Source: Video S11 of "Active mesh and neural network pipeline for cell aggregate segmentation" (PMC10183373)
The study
The authors build a pipeline that outlines and tracks single cells in 3D in small cell aggregates, combining a neural network with deformable surface meshes. They apply it to six mouse mammary gland organoids grown in Matrigel from healthy adult glands.

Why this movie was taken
It displays the segmentation of one organoid ("Movie 5"). It is a 3D rendering of meshes, not raw fluorescence. Solid volumes are nuclei (from SiR-DNA dye); surrounding wireframes are cell membranes (from membrane tdTomato). Nucleus meshes were manually corrected and tracked; membrane meshes were fitted automatically without correction. The colours are not explained in the paper; nucleus and wireframe of a cell appear to share one. Centroid motion is removed and the view follows the organoid's solid rotation, so whole-organoid drift and rotation should not be read from it. Single panel. Imaged by dual-view oblique plane light-sheet microscopy every 11 min for 24 h; 133 frames here. No printed clock or scale bar; a nucleus is about 8 µm across.

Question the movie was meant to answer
How do the positions, shapes and number of segmented cells and nuclei behave over a day, once whole-organoid movement is removed?

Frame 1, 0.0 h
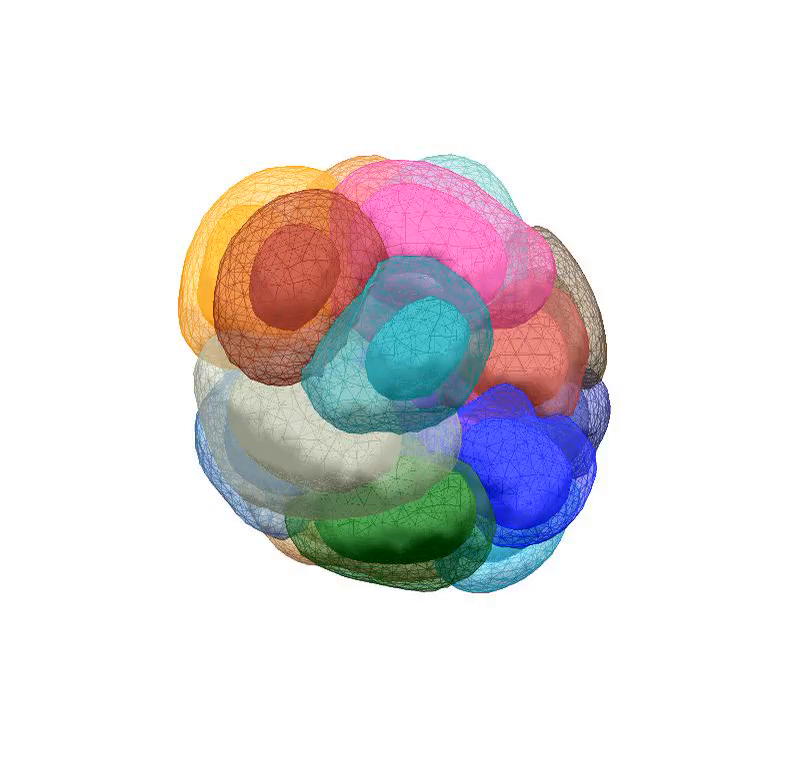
This is a small mammary organoid, a ball of epithelial cells from an adult mouse gland growing in Matrigel, a basement-membrane-like gel rich in laminin. In such organoids, cells generally grip the gel through integrins and each other through E-cadherin junctions. Contractile actomyosin balances these adhesions, so cells can stay attached while sliding past neighbours, dividing or, in many cultures, rotating together. With whole-organoid movement removed, the movie can show what remains: neighbour exchange, changes in cell and nuclear shape, and gain or loss of cells.

At the start the organoid is a compact, nearly round cluster, about 35 to 40 µm across if judged by nuclear size. Well over a dozen cells are visible on this side, each bulging slightly at the surface, so cohesion is strong but the outer boundary is not smoothed into a taut sheet. Where nuclei can be seen clearly, each cell holds one, filling much of its volume. Some nuclei are compact ovals, while others are large and stretched along the organoid's curved surface, probably because their cells are flattened over deeper neighbours. I see no paired daughter nuclei or clear division. The view cannot establish whether a lumen exists, nor luminal or basal identity, and overlaps between the uncorrected membrane meshes should not be taken as real cell contacts.

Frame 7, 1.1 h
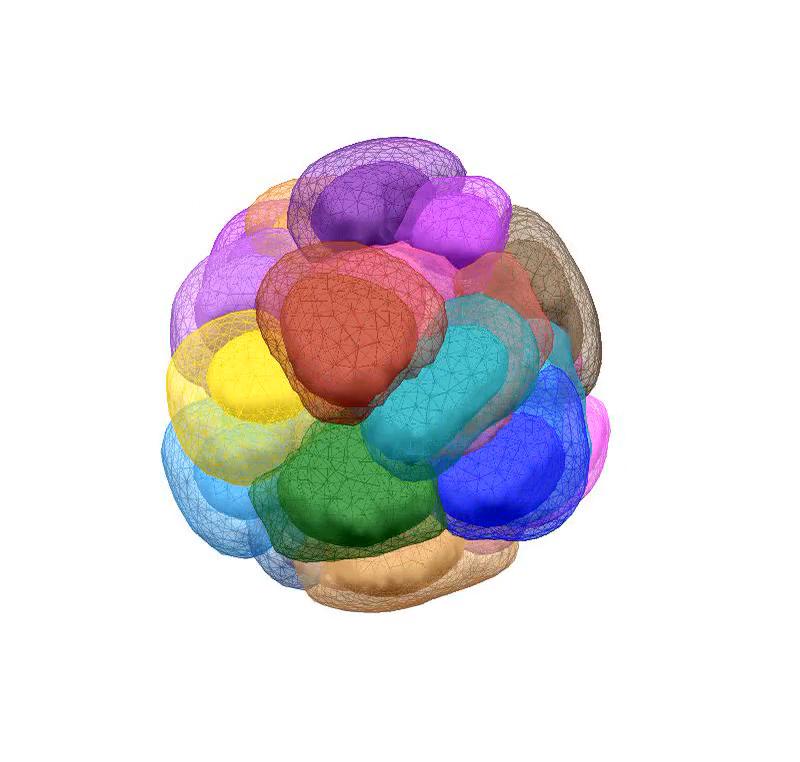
The cells are exchanging neighbours while the organoid stays compact, so its junctions are holding the cluster together yet remodelling within minutes. At first a broad, flattened cell lay between the central cell and the one below it. Between 0.2 and 0.5 h the lower cell advanced beneath the central cell as the broad one was displaced sideways. The upper-side neighbour then closed in too, partly covering the cell above the centre. Because these cells moved in different directions, leftover rotation alone cannot explain the rearrangement; actomyosin contraction and crawling on the gel or on neighbours are probable drivers.

The central nucleus rounded, then became elongated by 1.1 h, probably squeezed or turned between its neighbours. Cell number may also be rising: one large cell gives way to two differently labelled cells between 0.2 and 0.4 h, and between 0.9 and 1.1 h the displaced broad cell is replaced, in the same place, by two smaller ones with their own membranes and nuclei. One-for-two replacement within a single interval is what a tracked division should look like, and changing visibility alone does not explain it. I see no condensed mitotic nucleus beforehand, however, and separating two nuclei that had shared one mesh could look the same.

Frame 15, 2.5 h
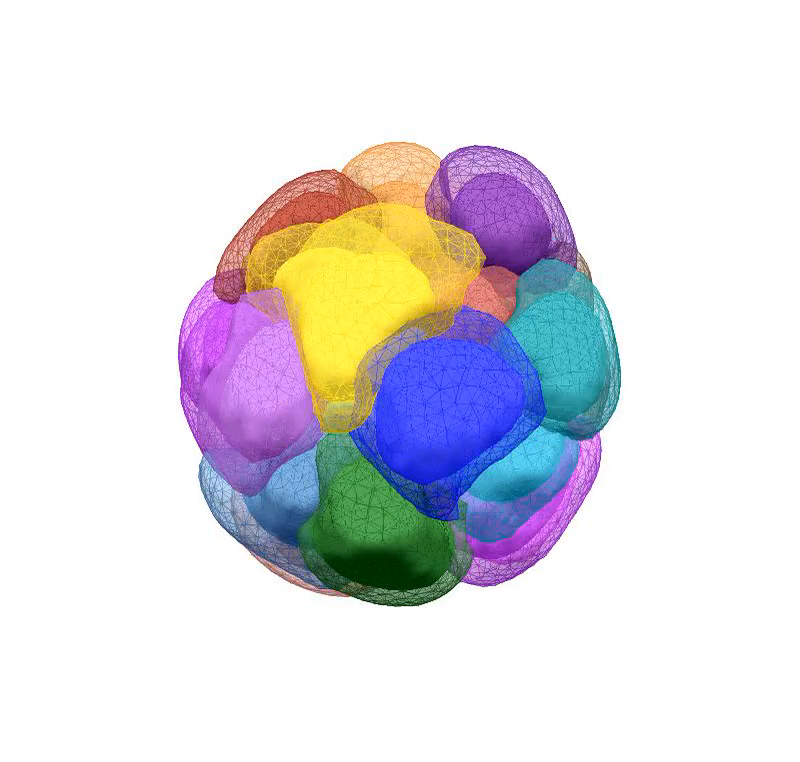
The surface cells are now exchanging neighbours in sequence without breaching the cluster. The cell that dominated the centre loses its contact with the neighbour beside it, while two cells from opposite flanks converge into the gap. By 1.6 h that neighbour has pulled off the cell below, letting the old central cell briefly face the lower flank cell. By 2.0 h the opposite flank cell has wedged between them, and by 2.5 h the two flank cells abut at the centre. Their opposed paths, over roughly a nuclear diameter, argue against leftover rotation. Junctions probably shrink under actomyosin tension and re-form between new partners, perhaps helped by crawling on the gel.

Nuclei deform during the passage: the departing one stretches at 1.6–1.8 h, then looks rounder at 2.0 h, as though squeezed and released. The incoming cell's nucleus becomes angular and tapered by 2.5 h, but a similarly labelled second nucleus, visible at 1.8–2.0 h, may overlap it. That pair does not establish division.

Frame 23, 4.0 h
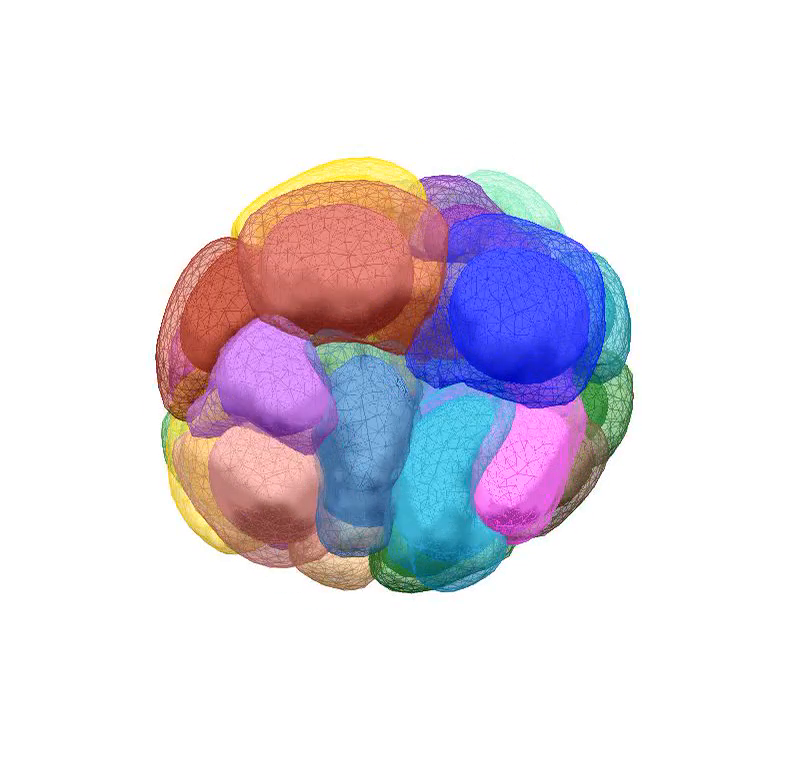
The contact made at 2.5 h proves short-lived: one flank cell withdraws toward the upper edge, and the other briefly borders the cell on the opposite side. By 3.1 h two lower cells have converged beneath it, where a third cell had separated them. Between 3.5 and 3.8 h it moves sideways quickly, exposing a large, previously almost hidden cell. That cell may have pushed up from a deeper layer, or may simply have been uncovered. Residual rotation could carry some cells over the edge, but not reverse contacts so quickly; junction remodelling with active crawling probably does.

The moving cell's nucleus becomes wedge-shaped at 3.1 h, bar-like at 3.5 h and round by 3.8 h. Transient squeezing, with elastic recovery of lamina and chromatin, fits, though turning end-on could look similar. The two converging cells' nuclei lengthen side by side, as if laterally crowded. I see no clear division.

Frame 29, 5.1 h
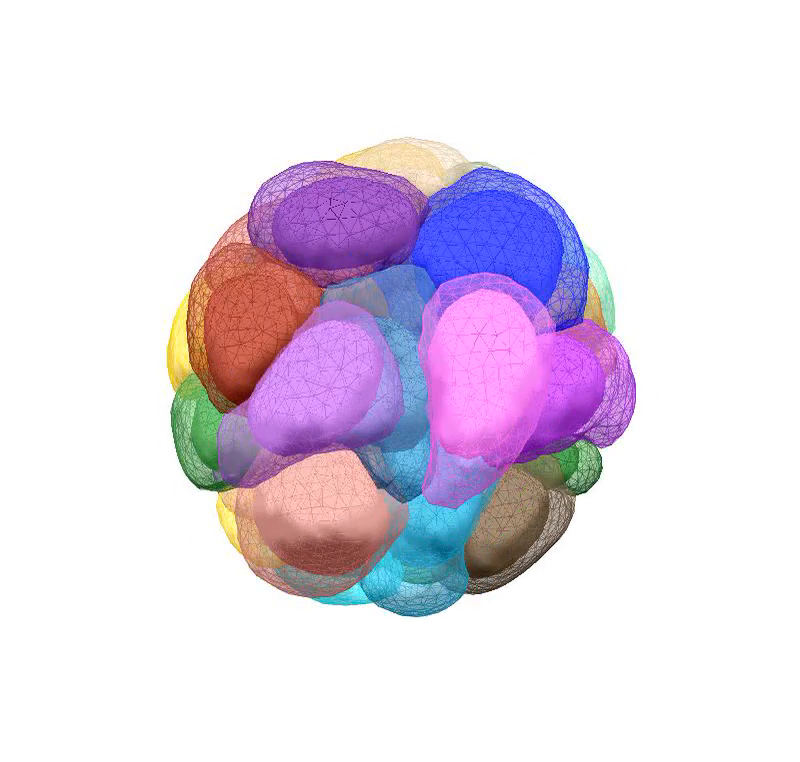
Surface cells are now closing over two neighbours, so cells are changing depth as well as partners. The paired cells with elongated nuclei lay side by side at 4.0 h. By 5.1 h, cells from both flanks have spread over them, leaving only a narrow strip exposed. They may be sinking inward, or simply being overrun.

One flank cell first slides downward until about 4.5 h, then reverses and climbs roughly a nuclear length by 5.1 h. The lower cell on the opposite flank barely shifts meanwhile, so this is not leftover rotation. The climbing nucleus stretches along its path at 4.7–4.9 h, then becomes broad in front with a tapered membrane tail behind. That polarity fits active crawling, probably with actin-driven protrusion ahead and myosin contraction at the rear.

The large cell exposed earlier is hidden again by 5.1 h as another upper-edge cell crosses in front, so its exposure was temporary. I see no division.

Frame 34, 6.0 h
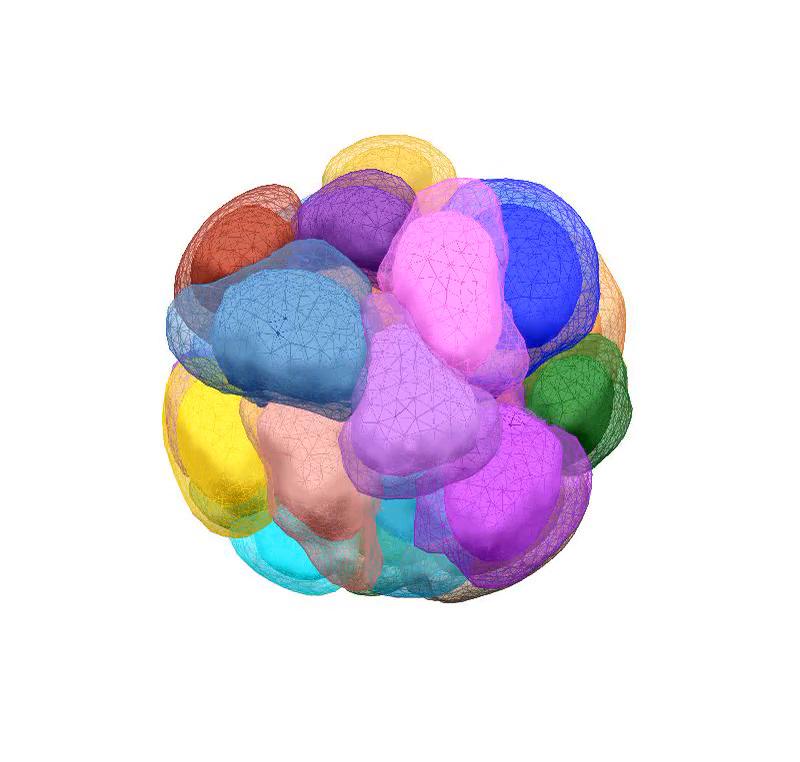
The overrun of the paired cells was partly reversible: one of them has returned to the surface while its partner stays mostly covered. The emerging cell's nucleus shows only as a narrow bar at 5.3–5.5 h, because the cell that overran it still covers its lower part, then is exposed more broadly by 6.0 h as the cell spreads over the flank. This weakens sinking inward as its explanation and favours temporary covering. The cell that had overrun it slips aside and crosses to the centre, separating it from the cells opposite.

The climbing cell continues upward, and its trailing membrane tail shortens between 5.1 and 5.6 h, supporting rear retraction, probably myosin-driven. The neighbour behind it instead descends about a nuclear length over the lower flank cell, which is nearly hidden by 5.8 h. Such opposed movement again argues for active exchange over leftover rotation.

The crossing cell's nucleus, rounded at 5.8 h, tapers toward the gap between its new neighbours by 6.0 h, and the nucleus below it narrows too, consistent with crowding. I see no division.

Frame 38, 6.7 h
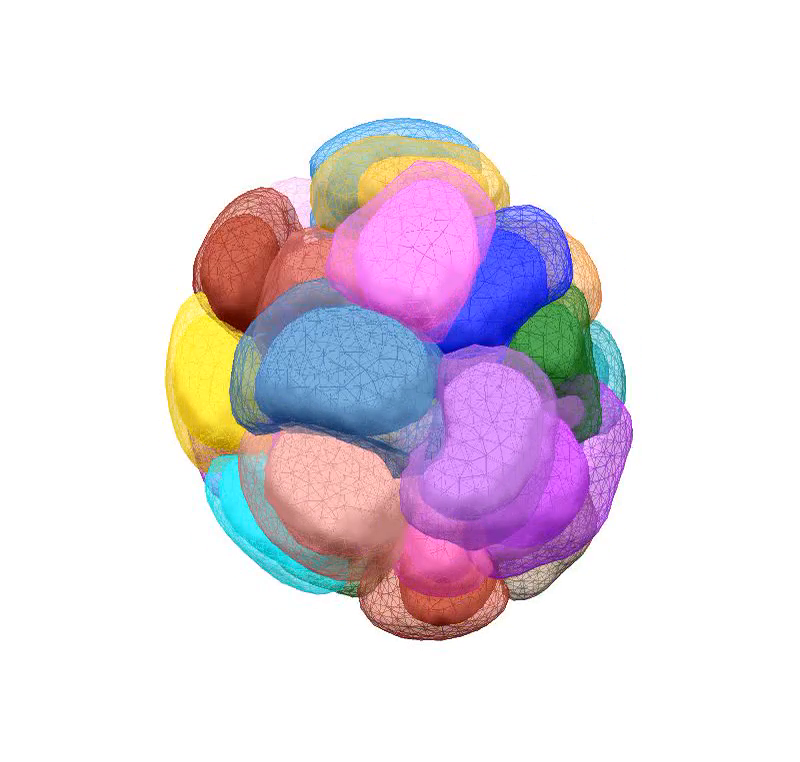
The crossing cell does not settle at the centre. It keeps moving onto the flank and partly covers the neighbour there by 6.7 h, while the cell it left behind follows it toward the centre. Its gap with the upper cell, open until 6.2 h, closes by 6.4 h as the two meet. By 6.7 h that contact has shrunk nearly to a point where four cells converge. This resembles the midpoint of a T1 neighbour exchange, in which other epithelia shorten one junction with actomyosin before building the next.

The crossing nucleus loses its taper and becomes kidney-shaped, most clearly at 6.5–6.7 h, with its hollow facing the following cell. That cell's membrane reaches into the hollow, so pushing by the neighbour probably indents the nucleus. The nucleus below the following cell broadens instead, as if relieved of crowding.

Near the upper edge one cell is covered by 6.5 h, while two appear at the bottom. These were probably uncovered or carried into view; I see no division.

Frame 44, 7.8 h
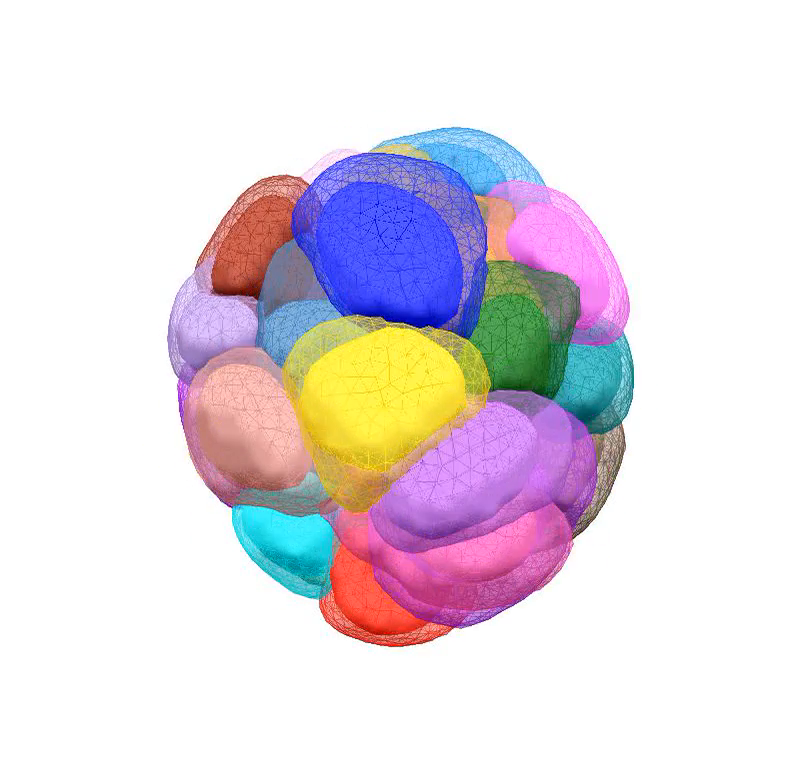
The four-cell meeting point resolves as a completed T1-like exchange. By 6.9 h the upper cell's flank neighbour has slid beneath it and met the central cell, and by 7.1 h it separates the two as the upper cell moves off toward the edge. The central cell meanwhile widens and wedges between the crossing cell and the lower cell.

Its gain is brief. Between 7.5 and 7.6 h a cell from the opposite flank advances most of a nuclear diameter over it, roughly 7 µm if nuclei are 8 µm wide, within one 11-min interval. Adjacent nuclei move less than half as far, and the upper one hardly at all, so leftover rotation cannot explain the step. The advancing nucleus also shows nearly twice the face it did, as though it had turned broadside or come out from between neighbours. Crawling over its neighbour, or sudden release from confinement, probably drives this. By 7.8 h the advancing cell's membrane tapers between the lower and crossing cells, perhaps as a leading protrusion, while the overrun cell partly reappears behind it.

The crossing nucleus loses its hollow, becoming a triangle, then a rounded oval, then a bar along the newcomer's border. This reversibility supports indentation by neighbours rather than a fixed nuclear shape. I see no division.

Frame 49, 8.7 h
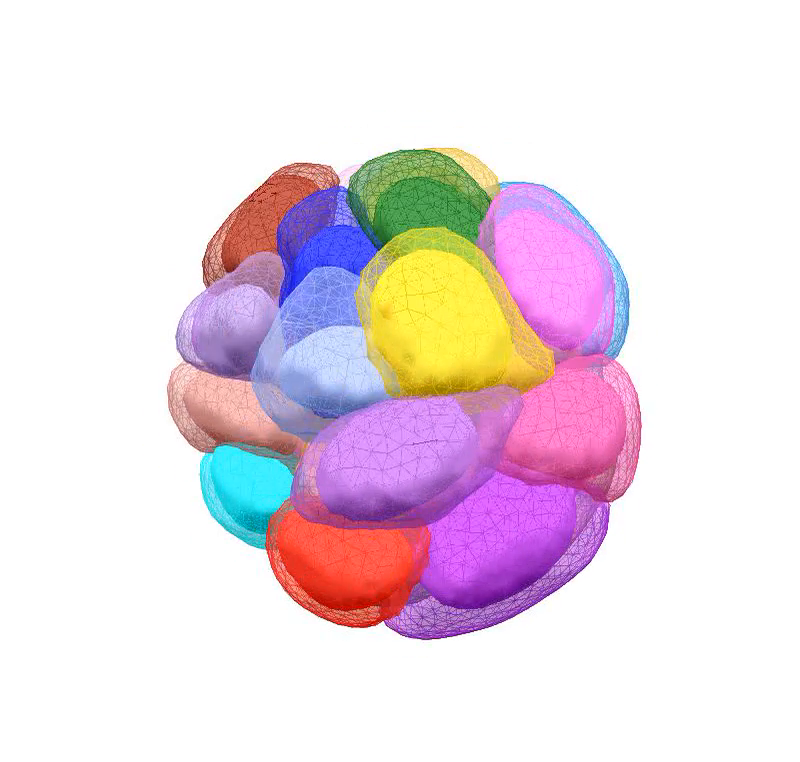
The advancing cell reverses, so its tapered membrane at 7.8 h was not a lasting leading protrusion. The taper retracts by 8.2 h while the crossing cell slides in beneath and the formerly overrun cell emerges beside it. Their new contact cuts the advancing cell off from the lower cell, another exchange without a lasting surface gap.

From 8.4 to 8.7 h it climbs between the upper cell and its flank neighbour, its nucleus lengthening along the path. A new taper, on the opposite side at 8.5 h, shortens by 8.7 h. This fits repolarised crawling with myosin-driven tail retraction, though neighbours may be pushing it. The upper cell becomes largely covered.

Below, a cell moves up the flank, exposing a large, flattened neighbour. The crossing cell's nucleus rounds by 8.2 h, then stretches sideways again by 8.7 h.

The emerged cell carries a different label from 8.5 h, but one nucleus remains in nearly the same place. Relabelling is likelier than division, which I cannot exclude.

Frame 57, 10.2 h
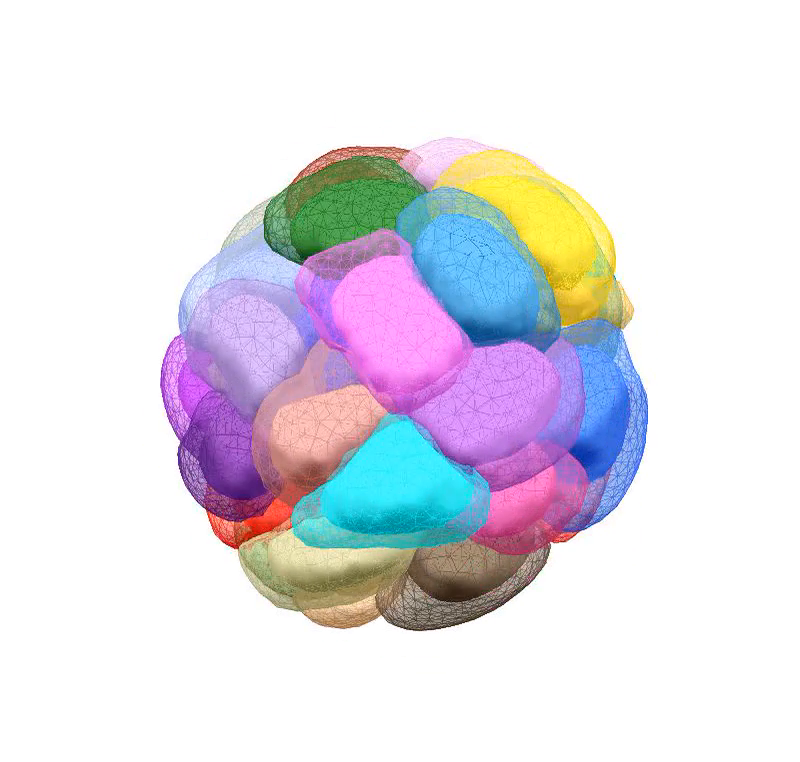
Cells from both flanks now converge on the crossing cell and replace it at the centre. The climbing cell's former flank neighbour slides inward beneath it, and the two pass in opposite directions between 8.9 and 10.0 h, which uniform leftover rotation cannot produce. Meanwhile a lower-flank cell pushes up under the crossing cell, parting it from the cell below by 9.3 h, and meets the incoming cell around 9.6 h. Crawling over neighbours with junction remodelling probably drives both moves.

The nuclei record the contacts. The crossing nucleus is hollowed on the side facing the incoming cell at 9.3 h, then recovers. The incoming nucleus curves around the follower's nucleus at 10.0 h, then straightens by 10.2 h. The lower-flank nucleus stays triangular from about 9.5 h, its apex wedged between neighbours, so its confinement lasts at least 40 min.

The large, flattened cell has probably divided. Its nucleus lengthens by 9.1 h, and by 9.3 h two smaller, newly labelled cells lie near the two ends of that long axis, each with its own nucleus and membrane; both remain at 9.5 h. Displacement within one interval does not fit this, but with no condensed nucleus seen, one mesh split into two nuclei remains possible.

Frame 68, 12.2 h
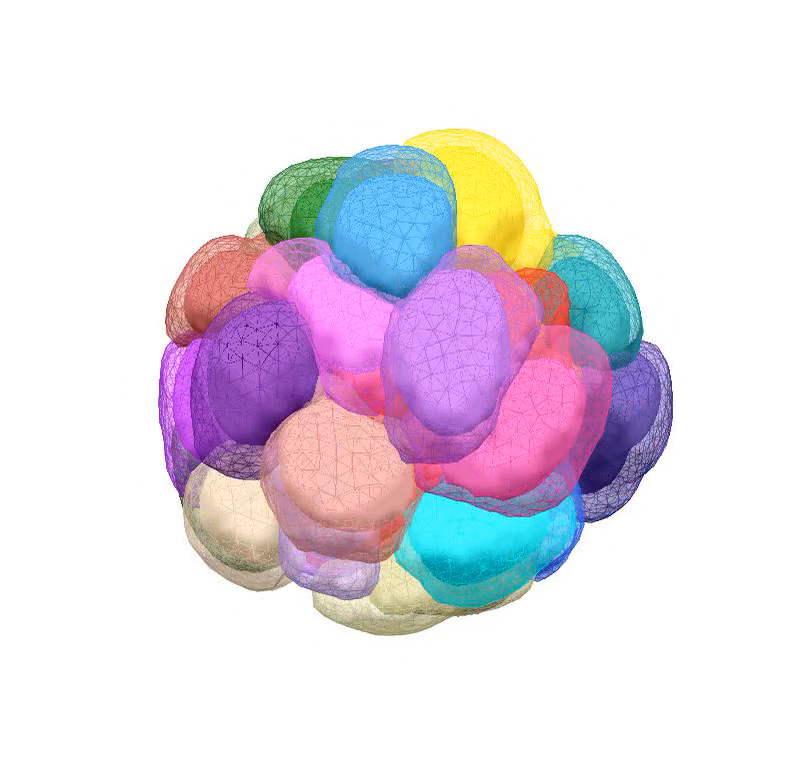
Cells keep trading surface positions, and coverings reverse within an hour. The cell with the triangular nucleus first slips down, parted from the central cell by its inner neighbour, then pushes back by 10.9 h and nearly hides that neighbour. The right-flank cell moves to the centre over it by 11.3 h. The hidden neighbour re-emerges from 11.5 h and shifts down by 12.2 h, while the right-flank cell climbs and another flank cell separates it from the formerly triangular one. On the opposite flank, one cell climbs about a nuclear diameter between 11.5 and 11.8 h as its neighbours descend, so leftover rotation cannot explain this; crawling with junction remodelling probably does.

The triangular nucleus is oblong by 10.5 h, so this confinement too was reversible. The climbing right-flank nucleus elongates by 12.2 h, probably squeezed between neighbours.

A deeper cell emerges from 11.6 h, is most exposed at 12.0 h, and is mostly covered again by 12.2 h; similar fragments in several gaps could be its extensions or mesh errors. I see no division.

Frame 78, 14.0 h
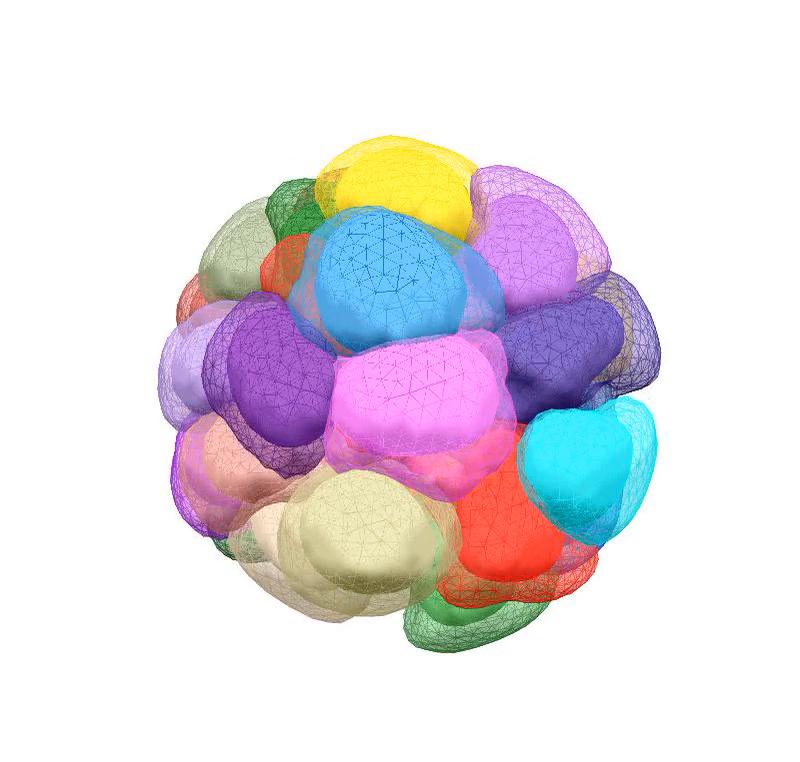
A cell that was squeezed between neighbours at 12.2 h takes the centre and, unusually, holds it for over an hour. By 12.5 h it has spread inward as the climbing right-flank cell pulls away toward the upper edge; by 12.7 h it separates that cell from those below. Its nucleus changes from an oblique oval to a kidney shape hollowed against the departing cell, then fills out as that cell leaves, again fitting reversible indentation.

Several right-side cells climb together before 13.1 h, so leftover rotation may contribute. From 13.5 to 14.0 h, however, a bottom cell rises to touch the central cell while the lower-right cell descends, which favours active exchange, probably through junction remodelling and crawling. The upper-left neighbour closes over the gap beside the central cell.

Two similarly labelled nuclei flank that gap at 13.1 h. Fragments on both sides at 12.7 h suggest that a hidden nucleus was uncovered; with no condensed nucleus seen, division is not established.

